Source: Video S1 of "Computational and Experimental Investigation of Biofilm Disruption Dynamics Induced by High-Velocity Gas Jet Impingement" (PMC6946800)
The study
The authors aim a high-speed air jet perpendicularly at biofilms of Streptococcus mutans, a dental pathogen that causes caries, film the response with a high-speed camera, and compare it with computational fluid dynamics simulations.

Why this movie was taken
It is the experimental recording used to generate data for the computational analysis. An S. mutans UA159 biofilm (about 52 µm thick) was grown for 72 h on a glass microscope slide. Air leaves a nozzle of 2 mm internal diameter, held 5 mm from the biofilm at 90°, at 41.7 m/s. The camera views the back of the slide at 2,000 frames per second. There is no fluorescent marker: in this grayscale image thicker biofilm and cell clusters look light, the thinner base biofilm gray, and the bare slide background dark. At the start a shutter between jet and biofilm is lifted away. Single panel, with caption text printed above it; clock in ms (0 to 900 ms); scale bar 1 mm.

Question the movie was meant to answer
How does the biofilm respond to the air jet over time, and where, how far and how fast do any changes occur?

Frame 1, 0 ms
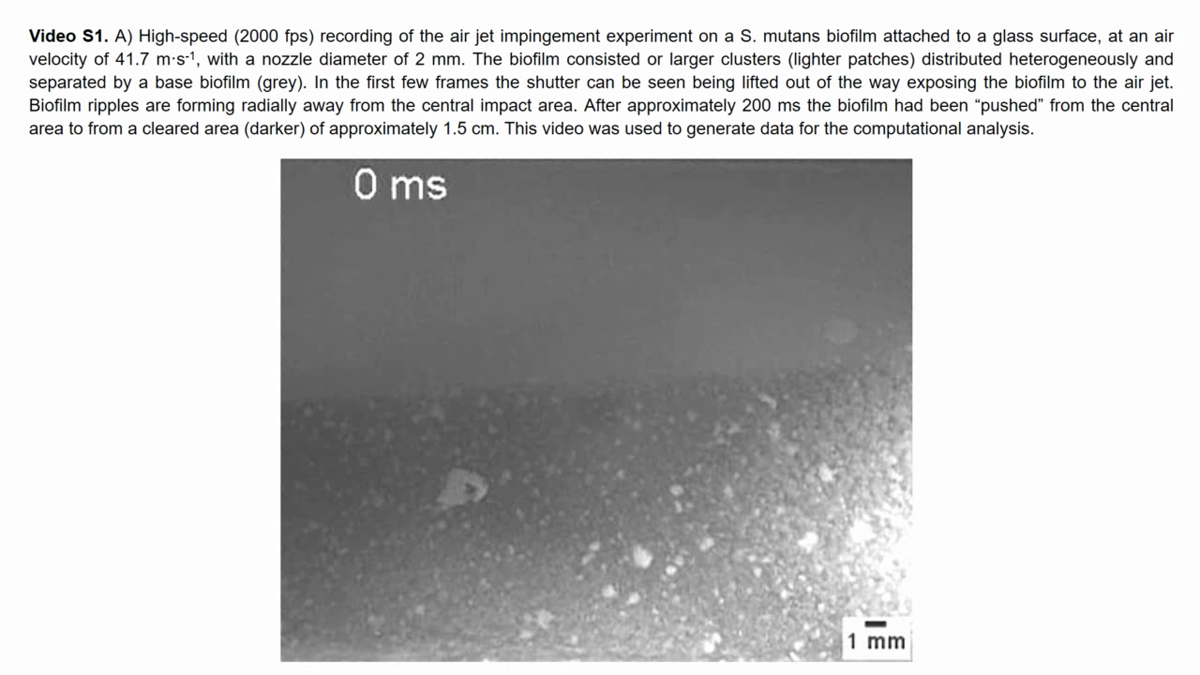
The system is a living film of *Streptococcus mutans*, cocci embedded in a hydrated matrix they secrete. In this species, the matrix typically contains glucans made from sucrose by glucosyltransferases, along with extracellular DNA and proteins. It glues cells to each other and to the surface, much as in dental plaque. Such biofilms are viscoelastic: they spring back from brief, mild loads but yield and flow when stress persists or exceeds the strength of the matrix. The jet will test that balance, pressing hardest where it strikes and shearing the film as air spreads outward along the glass. On a millisecond scale the cells cannot regulate genes or grow, so any response should be mechanical, set by matrix cohesion and adhesion to the slide.

The biofilm still looks undisturbed. Its lower expanse is a granular base layer studded with denser cell clusters, most well under 1 mm and one irregular patch about 2 mm across, so 72 h of growth has built an uneven film. There are no ripples or cleared zone. The smooth area above the slanting edge is probably the shutter, or slide lacking textured biofilm; one frame cannot decide. Uneven lighting probably adds to the brightness at one side, so it need not mean thicker growth there.

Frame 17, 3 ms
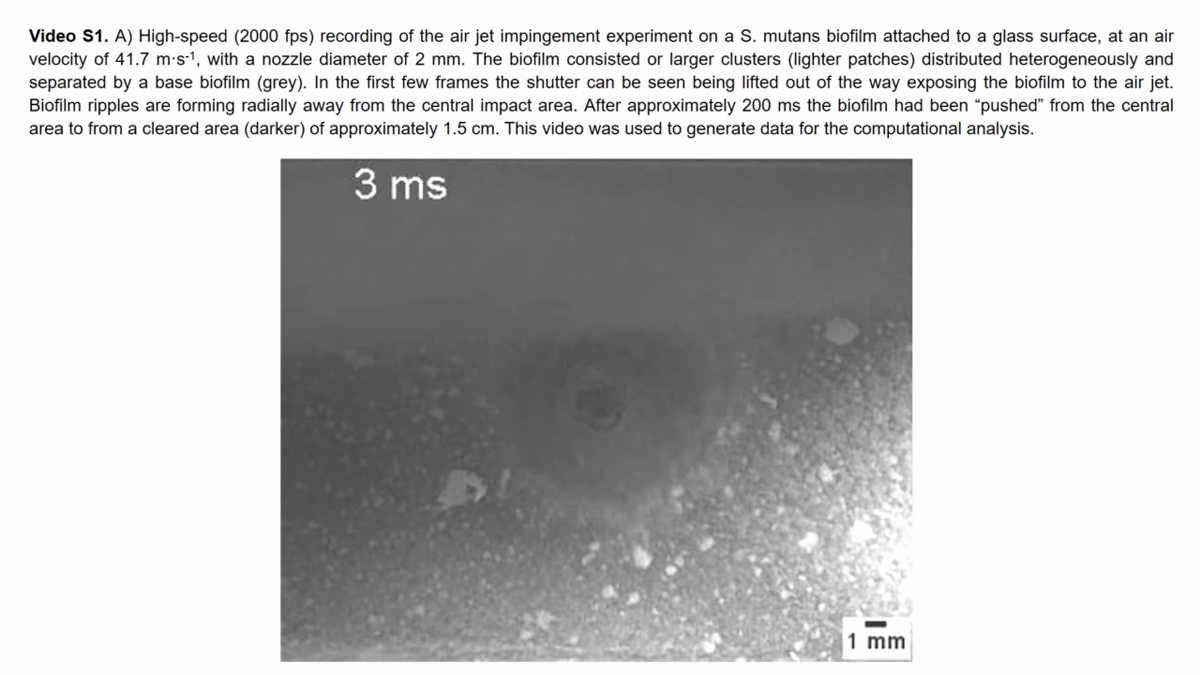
The jet has reached the biofilm, and within about 3 ms the matrix around the impact point is giving way. A spot about 2 mm wide, matching the nozzle, has darkened, so biofilm there is probably thinned, though bare glass is not certain. Around it, the granular texture and small clusters have smeared into a smooth, roughly circular zone with faint curved bands near its centre. The outer edge lies about 4 mm from the centre by 1 ms and 5 mm by 3 ms, so the spread is already slowing, as expected if wall shear weakens with distance.

The paler, hazy rim suggests displaced cells and matrix piling up where shear no longer exceeds the yield strength. Motion blur or displaced surface liquid could also contribute to the smoothing. Beyond the rim, the 2 mm patch and other clusters hold their positions, so the film fails locally rather than sliding as a sheet.

The smooth upper area is the shutter: its edge has retreated, uncovering more textured biofilm.

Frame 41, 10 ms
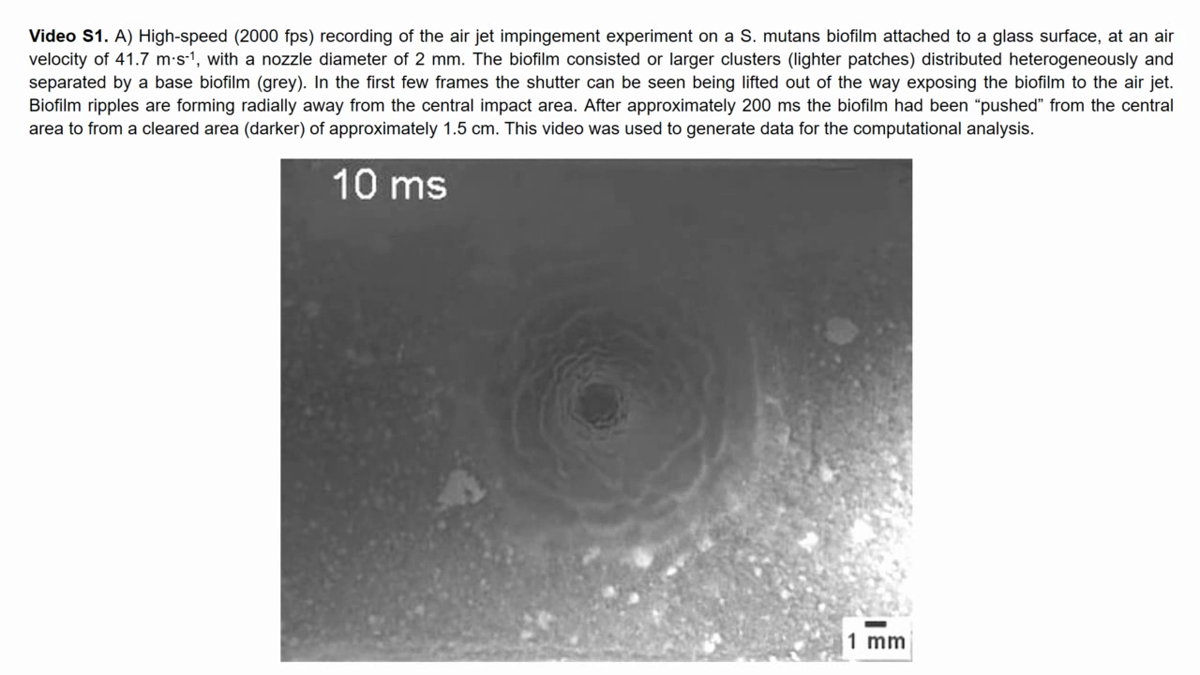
The biofilm is now flowing and rippling like a viscous liquid under the air that spreads along the glass. The faint bands of 3 ms have become sharp concentric crests within a few milliseconds, tightly spaced (under 1 mm) around the impact point and wider apart farther out. Shear probably amplifies small unevenness in the softened matrix, an interfacial instability of the Kelvin-Helmholtz type; *S. mutans* biofilm hit by a high-velocity microspray also flows and forms interfacial instabilities (PMC7441732). Elastic buckling of a compressed film could also wrinkle it, but the crests travel outward, which favours flow. Their scalloped outlines probably reflect local differences in thickness and cohesion.

Continuous crests reach about 6–7 mm from the centre by 10 ms, slower than the initial burst. On the flank nearest the pale outer cluster, however, a narrow fold or crack-like line has already formed about 10 mm out and granules between it and the crests are smeared, so stress there has run well ahead of the rippling film. The dark core has sharpened but remains about 2 mm wide. The large patch has moved by only about 0.1 mm.

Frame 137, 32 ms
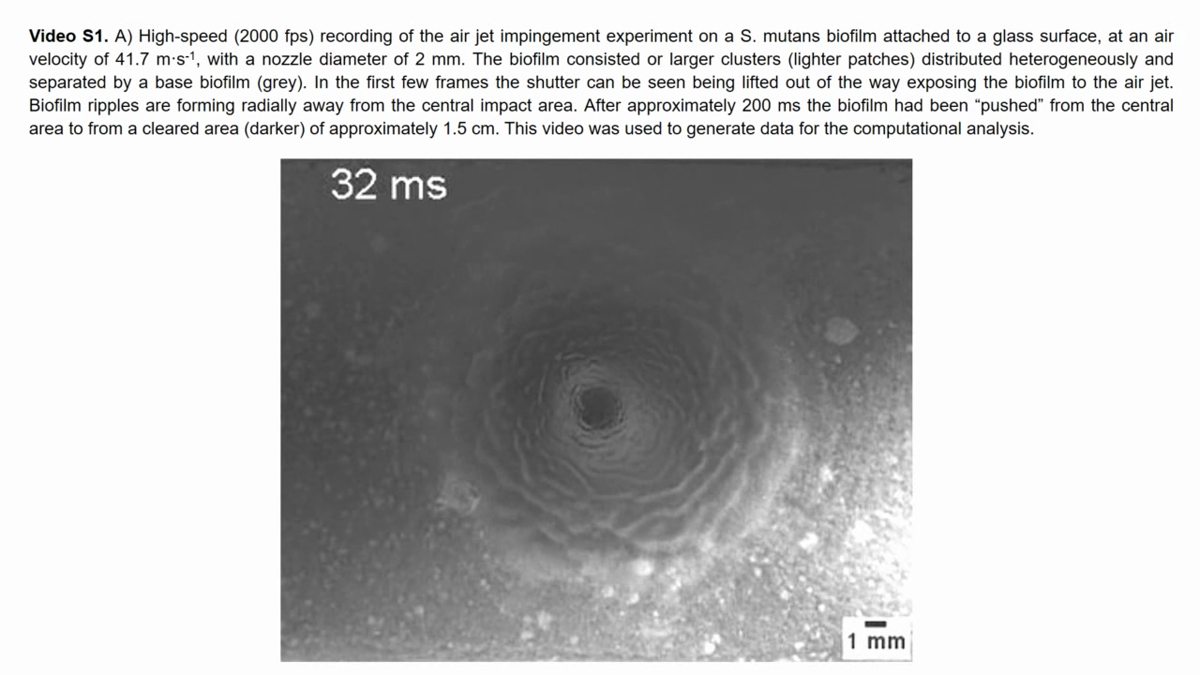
The biofilm keeps flowing outward, but its spread is slowing as the air's shear weakens with distance. The edge of continuous rippling has advanced by roughly 1–2 mm in 22 ms, to about 6 mm from the impact point on the side near the large patch and 8–9 mm on the opposite side. That asymmetry probably reflects uneven thickness, cohesion or adhesion, although slight jet tilt could contribute.

New crests keep appearing inside the older ones, so the few broad rings have become a crowded, branching and merging set. Continued generation under a steady jet favours a sustained shear-driven instability over a single buckling event. Crests bunch near the pale outer band, where displaced matrix is probably compressing against biofilm that still resists.

The 2 mm patch has lost its sharp outline from around 20 ms and has been carried outward by about 0.6 mm, to nearly 9 mm from the impact point, although the crests have not reached it. The film ahead of the ripples is therefore already sliding or stretching, and even this large aggregate does not hold. The dark core remains about 2 mm wide, so mobilisation still far exceeds obvious clearing.

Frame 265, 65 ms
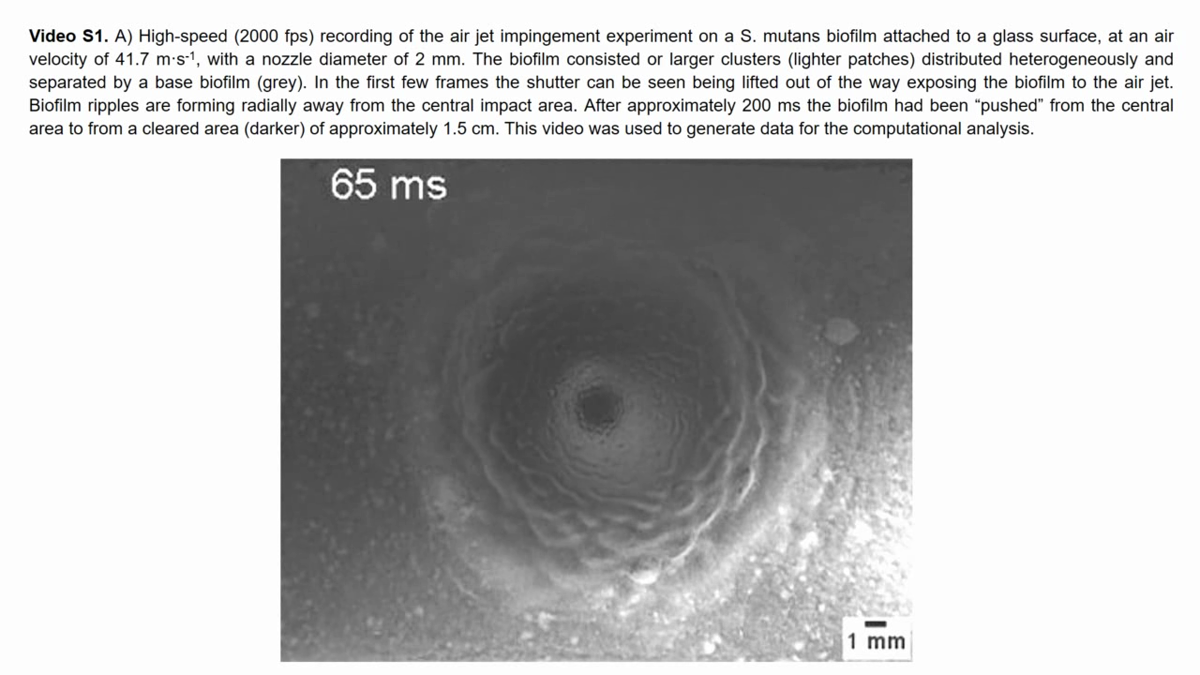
The biofilm is shifting from rippling across most of its mobilised area to thinning inside and piling up outside. Between the core and the crests, many fine ripples have faded and the film looks smoother and, on one flank, darker. Air shear has probably carried much of the loose, wave-forming matrix outward, leaving a thinner layer. A paler ring around the core suggests that some biofilm remains there, and the core is still about 2 mm wide.

The strongest crests have moved out by roughly 1 mm in 33 ms, to about 6–8 mm from the impact point. They are merging into fewer, steeper ridges, probably because arriving material slows where shear weakens and compresses against attached biofilm. The 2 mm patch is blurred and pitted on its inner side but still recognisable; it has been carried another 0.5 mm or so outward, as a raft within the pale band. A dense cluster first seen nearly 8 mm out has shifted about 0.5 mm as ridges crowd against it, roughly 1 mm since the start. It lags the crests, so it adheres more firmly or slides with a slower underlayer, but it is not fixed. Another, nearly 12 mm out, stays put, marking biofilm that still resists.

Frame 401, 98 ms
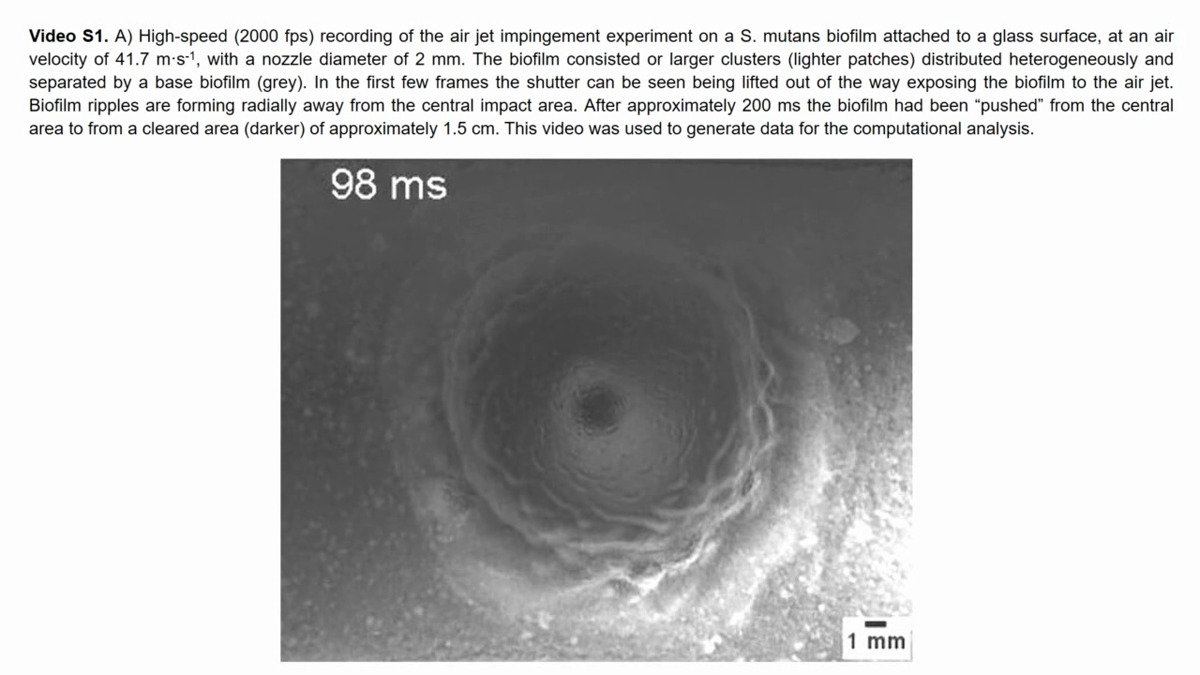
The biofilm is draining from its interior into a rim that is now almost stalled on one side. On the flank nearest the intact outer cluster, the outermost ridges advance only about 0.3 mm in 33 ms, against roughly 1 mm in the previous interval, and one knot about 7.5 mm from the impact point barely moves. It may be pinned by well-attached biofilm. The opposite, earlier-lagging flank still advances by roughly 0.8 mm, so the mobilised area is becoming rounder.

Inner crests close on the slowed ridges and merge with them, while the smooth, dark interior widens. This fits net outward transport, with shear near the rim now close to what the matrix can resist. The dense cluster has shifted another 0.3 mm or so, to about 9 mm, and now rides as a bright lump at the front of the ridges with a dark pit opening behind it. The film on its inner side is probably thinning or pulling away as the lump is pushed along.

Beyond the ridges, the pale, smeared band bulges outward in lobes, suggesting uneven yielding. The 12 mm cluster stays essentially in place. The paler, finely rippled biofilm around the 2 mm core persists, so clearing remains incomplete.

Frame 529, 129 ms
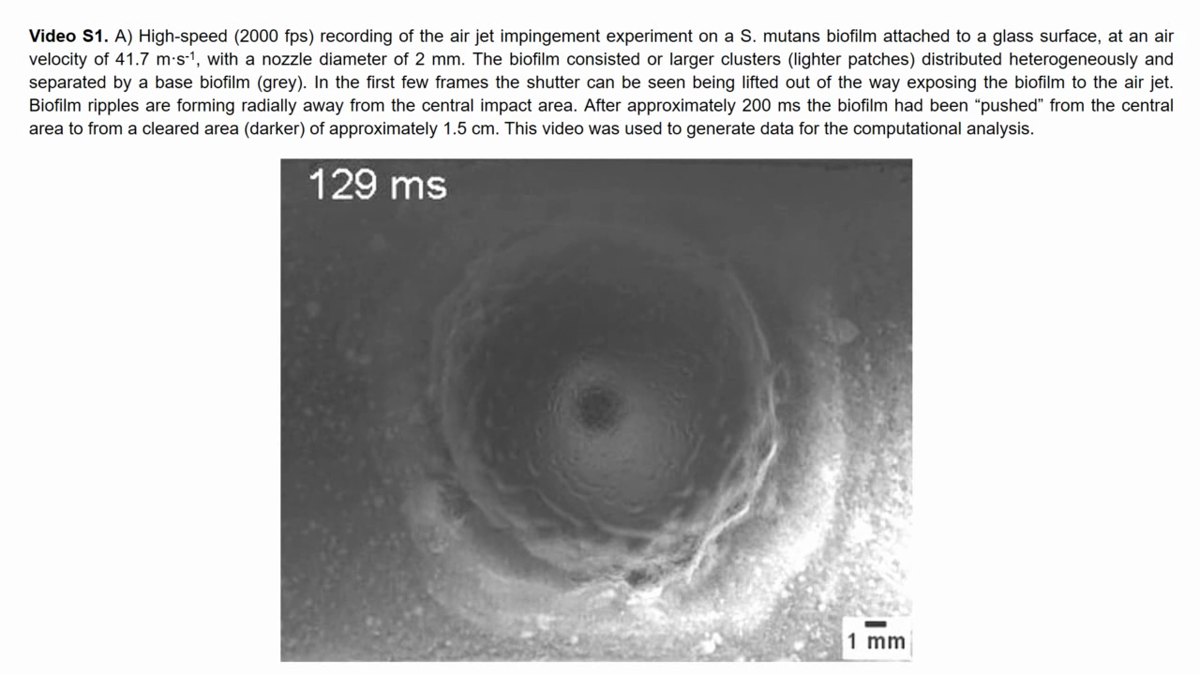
The biofilm is consolidating its displaced matrix into a rim while the area inside drains. On the flank nearest the intact outer cluster, several braided strands close up and merge into one or two sharp ridges just over 8 mm from the impact point, advancing only about 0.3 mm in 31 ms. The opposite flank advances roughly 0.5 mm, so it is slowing too. Incoming matrix probably stacks against biofilm that shear can barely move, and cohesion lets neighbouring crests fuse rather than break into fragments.

The smooth pale band beyond the ridges widens by roughly 0.5 mm and reaches the near side of the 12 mm cluster, which stays in place. Its growth while the ridges nearly stall suggests the rim is pushing or smearing softer biofilm ahead of it, although expelled liquid could contribute. The dense lump at the ridge front moves another 0.5 mm.

Inside, the remaining ripples weaken, consistent with a thinner layer that supports smaller waves. The paler biofilm around the 2 mm core persists. Low shear is not a good explanation for it: in impinging jets generally, wall shear vanishes only at the stagnation point and is high roughly a nozzle radius to a diameter out, where this paler ring lies. A strongly attached basal layer, or light from the nozzle face seen through the thinned film, is as likely.

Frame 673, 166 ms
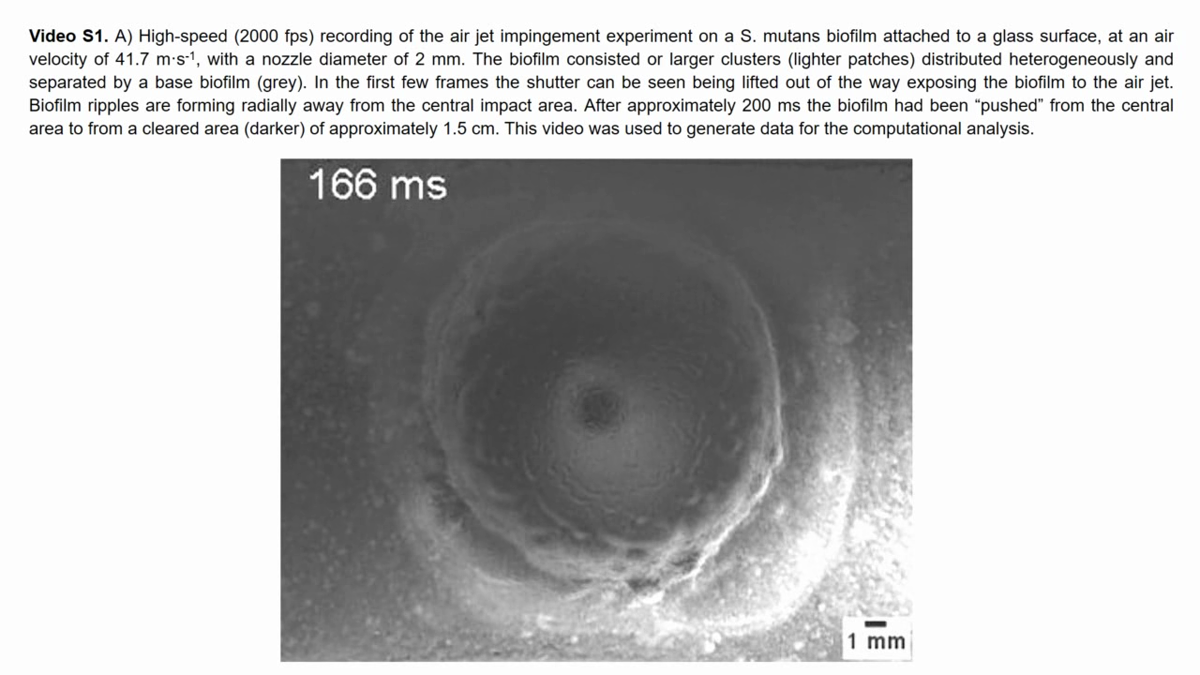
The biofilm rim is slowing and tightening, but it is still yielding. On the flank facing the 12 mm cluster, the last separate strands fuse into one smooth ridge by about 154 ms. This ridge moves only about 0.3–0.4 mm in 37 ms, to nearly 9 mm from the impact point, while the opposite flank gains about 0.4 mm. Matrix cohesion probably lets the ridge behave as a continuous band, pulling local kinks straight, although one dark-centred knot persists within it.

Dark pits and a widening gap between ridge and outer band on one side suggest that the piled biofilm is folding or stretching unevenly; shadows could exaggerate them. The gap lies just inside the displaced patch, so that raft is moving away from the ridge behind it. Beyond the ridge, the pale band spreads by nearly 1 mm and now overlaps the 12 mm cluster, which loses contrast but still holds its place. Mobile material is therefore reaching farther than the ridge itself and passing over attached biofilm.

The drained interior is about 16 mm across, but paler, faintly rippled biofilm still surrounds the 2 mm core. Thinning is therefore extensive, while clearing to glass remains incomplete.

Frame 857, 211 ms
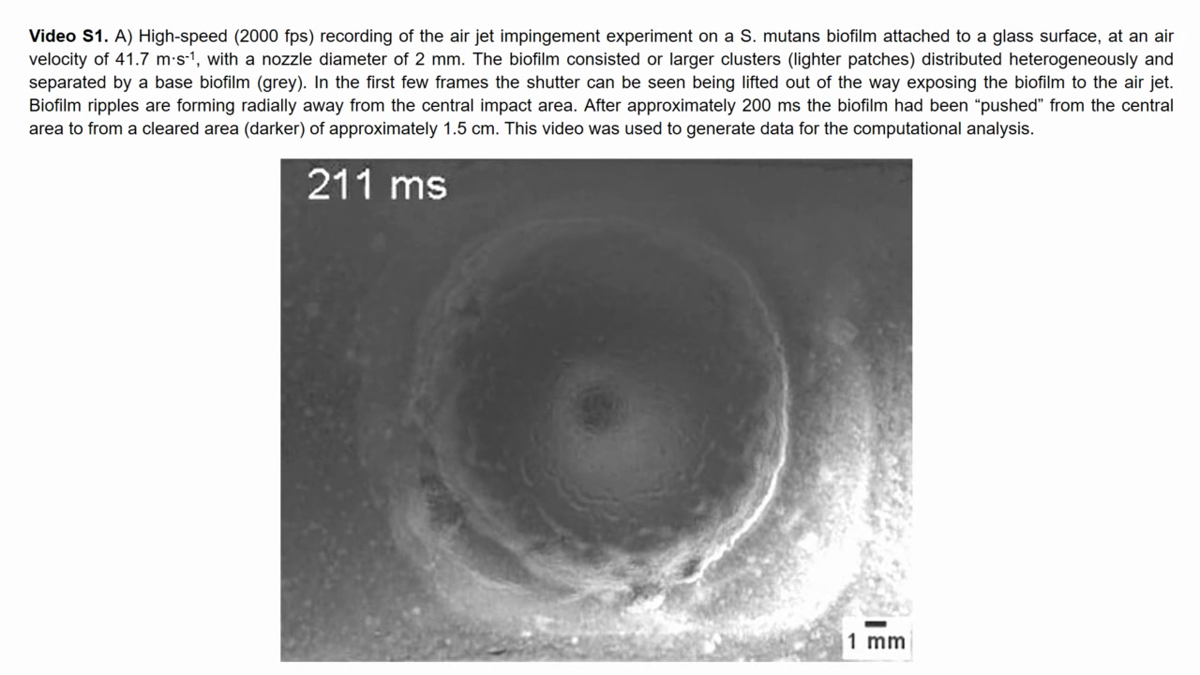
The biofilm rim is now creeping rather than flowing. Over 45 ms the ridge facing the 12 mm cluster advances about 0.3–0.4 mm, to just over 9 mm from the impact point, and the opposite flank gains about the same. Air shear there probably only just exceeds what matrix cohesion and adhesion to the slide can hold.

The dark-centred knot loses its kink by about 197 ms and the ridge becomes a smooth arc, so any pinning there was temporary. Tension along the cohesive rim could have drawn it straight, as could local detachment. One of the pits has faded, though others persist, so the pile is compacting unevenly.

The pale band is passing over the 12 mm cluster, which is at its most blurred near 190 ms yet does not shift. A soft surface layer or expelled liquid moving over anchored biofilm explains this better than sliding of the whole film.

The darkest, most thinned area is now about 15 mm across, but it is not empty or still. On the flank facing the 12 mm cluster, faint strands about 5 and 7 mm out drift another 0.3–0.4 mm toward the rim, so residual matrix is still being carried outward. The paler layer around the 2 mm core persists, so clearing is not total.

